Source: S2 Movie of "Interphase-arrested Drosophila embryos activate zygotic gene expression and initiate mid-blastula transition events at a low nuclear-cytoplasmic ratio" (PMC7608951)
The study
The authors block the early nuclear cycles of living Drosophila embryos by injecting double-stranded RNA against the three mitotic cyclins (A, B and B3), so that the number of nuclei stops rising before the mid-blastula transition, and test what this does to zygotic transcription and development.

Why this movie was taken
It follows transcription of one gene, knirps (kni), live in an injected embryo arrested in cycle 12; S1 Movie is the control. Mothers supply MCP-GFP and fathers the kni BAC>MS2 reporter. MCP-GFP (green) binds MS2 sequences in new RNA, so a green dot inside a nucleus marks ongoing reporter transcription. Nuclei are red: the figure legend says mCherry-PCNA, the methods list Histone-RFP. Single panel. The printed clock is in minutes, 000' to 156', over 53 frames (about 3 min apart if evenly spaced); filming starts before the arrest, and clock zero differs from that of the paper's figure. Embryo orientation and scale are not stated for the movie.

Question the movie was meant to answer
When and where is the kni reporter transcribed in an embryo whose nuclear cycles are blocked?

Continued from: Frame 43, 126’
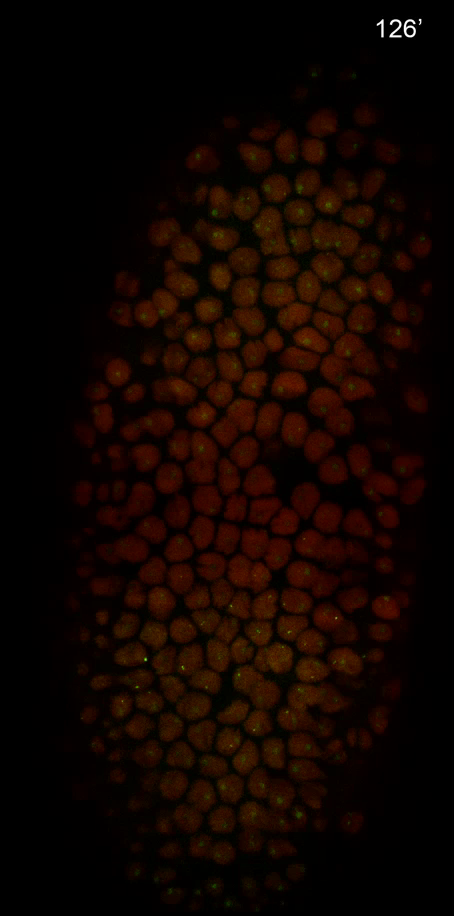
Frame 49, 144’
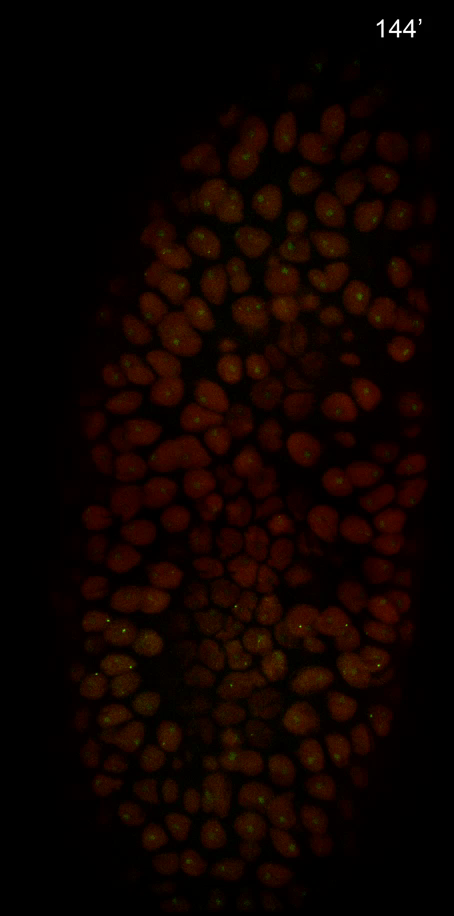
The arrested embryo now seems to be folding inward along the visible midline. After crowding together, central nuclei shrink in outline and dim from about 132' in the far half and more clearly from 138' in the *kni* band. By 144' they form an irregular lengthwise strip of faint, overlapping nuclei, while flank nuclei stay sharp and become rounder and better separated. Because neighbours stay in focus, the strip is probably sinking, as in an attempted ventral furrow driven by apical contraction. Individual nuclei dropping into the yolk is the main alternative; without a membrane or myosin marker, neither is proven.

No nucleus condenses or divides, now about 105 minutes after reassembly. The *kni* band persists with fewer loci: about ten sharp MCP-GFP dots remain at 144', on both flanks and in a few central nuclei, so the fading at 126' was not complete shutdown. One far-half nucleus keeps a sharp dot from about 135', distinct from the broad nuclear spots, possibly weak anterior *kni* activity.

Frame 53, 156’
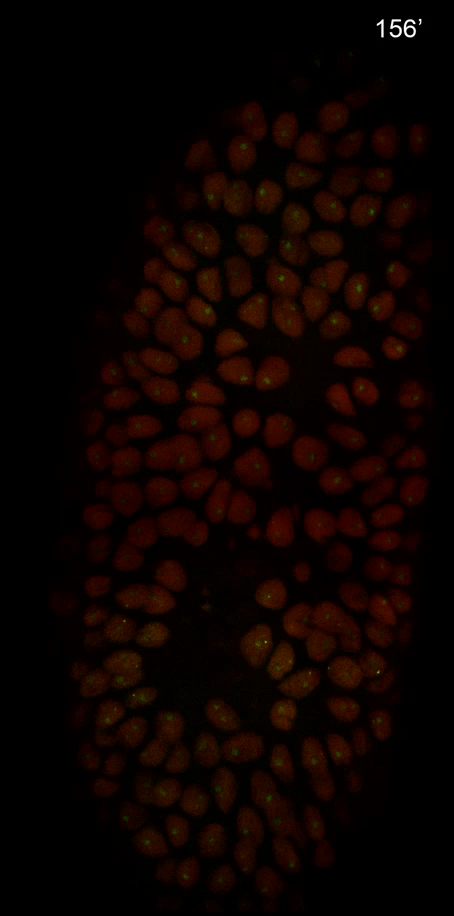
The cortex is losing its central nuclei from view in two separate patches. The far-half patch is nearly empty by 147'. In the *kni* band, crowded nuclei dim in place between 147' and 150' and are gone by 153', leaving a wide clearing. Nuclei between the patches stay sharp, and flank nuclei do not close the gaps. The continuous ventral furrow I favoured at 144' therefore looks less likely than local sinking or nuclear fallout, although two inward pits remain possible. Tiny fragments in the band clearing suggest that some nuclei break down.

The fading *kni* band partly reflects this loss: one sinking nucleus still carries a sharp MCP-GFP dot at 147', then dot and nucleus vanish together. Only a handful of loci remain active at 156', in the band's original position. One nucleus at the clearing's edge keeps its dot from 150' onward, while many sharp neighbours are silent, so transcription also appears to be declining.

No surviving nucleus divides about 117 minutes after reassembly, consistent with lasting arrest. In this embryo, patterned *kni* transcription did not require further division.

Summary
Syncytial nuclei divide when maternal cyclins activate Cdk1, while *kni* reads maternal and gap-protein positional cues. Here cyclin depletion first delayed division. About a hundred nuclei, probably in cycle 11, stayed in interphase until about 027', with only a few *kni* loci active toward one pole, three of them sustained for 6 to 9 minutes. A mitotic wave then ran from both poles to the middle (about 027' to 039'), doubling the nuclei and leaving some faulty products, many of them later lost from the cortex. The marker left fading nuclei for the cytoplasm and returned to daughters, which fits PCNA better than histone.

No further division followed for about 117 minutes, consistent with lasting arrest in cycle 12. Nuclei swelled until about 080', and *kni* restarted at 042', formed a regional domain by 045' and a transverse band by 051', and reached forty to fifty active loci by 057' and about sixty near 102'. Loci flickered within a fixed territory. From about 102' nuclei crowded and shifted; the band weakened from 111' to 126', and two cortical patches had lost their nuclei by 153'.

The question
The reporter is transcribed mainly after the last division, from 042', in a band between the middle and one pole. The frames at 045', 051' and 090' show this clearly; a handful of loci remain at 156'. Patterned transcription therefore did not need further divisions in this embryo.

The control movie suggests that its timing did not need them either. Counted from nuclear reassembly after the same division, regional *kni* activity begins within about 6 minutes in both embryos, is aborted by mitoses only in the control, and has fallen by about half roughly 80 to 90 minutes on. About a fifth of visible nuclei are active in each. Since the control's dots fade while its nuclei are still in view, the decline here is probably real silencing as well as nuclear loss.

The small nuclei beyond the cap on the band's side are probably pole cells, so the band is probably the posterior *kni* domain. An anterior domain remains uncertain, because broad MCP-GFP spots obscure weak loci, and MCP-GFP is only half as detectable in the middle. This compares one embryo with one control, and the delayed interphase before the division is left out of the alignment.

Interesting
1. The delayed mitosis still swept from poles to middle, and several daughters were small, lobed or bridged. Residual cyclin may suffice for entry but not for reliable segregation. The wave is clear; the cause is a guess. A Cdk1 activity sensor with labelled histone, across dsRNA doses, would test it.

2. Broad MCP-GFP spots, nearly twice as wide as *kni* dots, appeared from about 072' to 078' in both halves and in the probable pole cells. The control develops them too, so arrest does not cause them. Coat protein may collect in nucleoli or another nuclear body. I am fairly confident that they are not *kni* transcription. Embryos lacking the MS2 reporter, imaged with a fibrillarin marker, would decide.

3. Nuclei crowded toward the midline of the visible face, then vanished from two separate patches. This could be attempted furrowing, local sinking or damage-induced fallout. Sinking began about 95 minutes after reassembly, near the age at which the control's surface also becomes uneven, which hints at attempted gastrulation on schedule; the control shows no such clearings on its filmed face. Deep z-stacks with membrane and myosin markers, plus Chk2 mutants to block damage-induced fallout, would separate these.

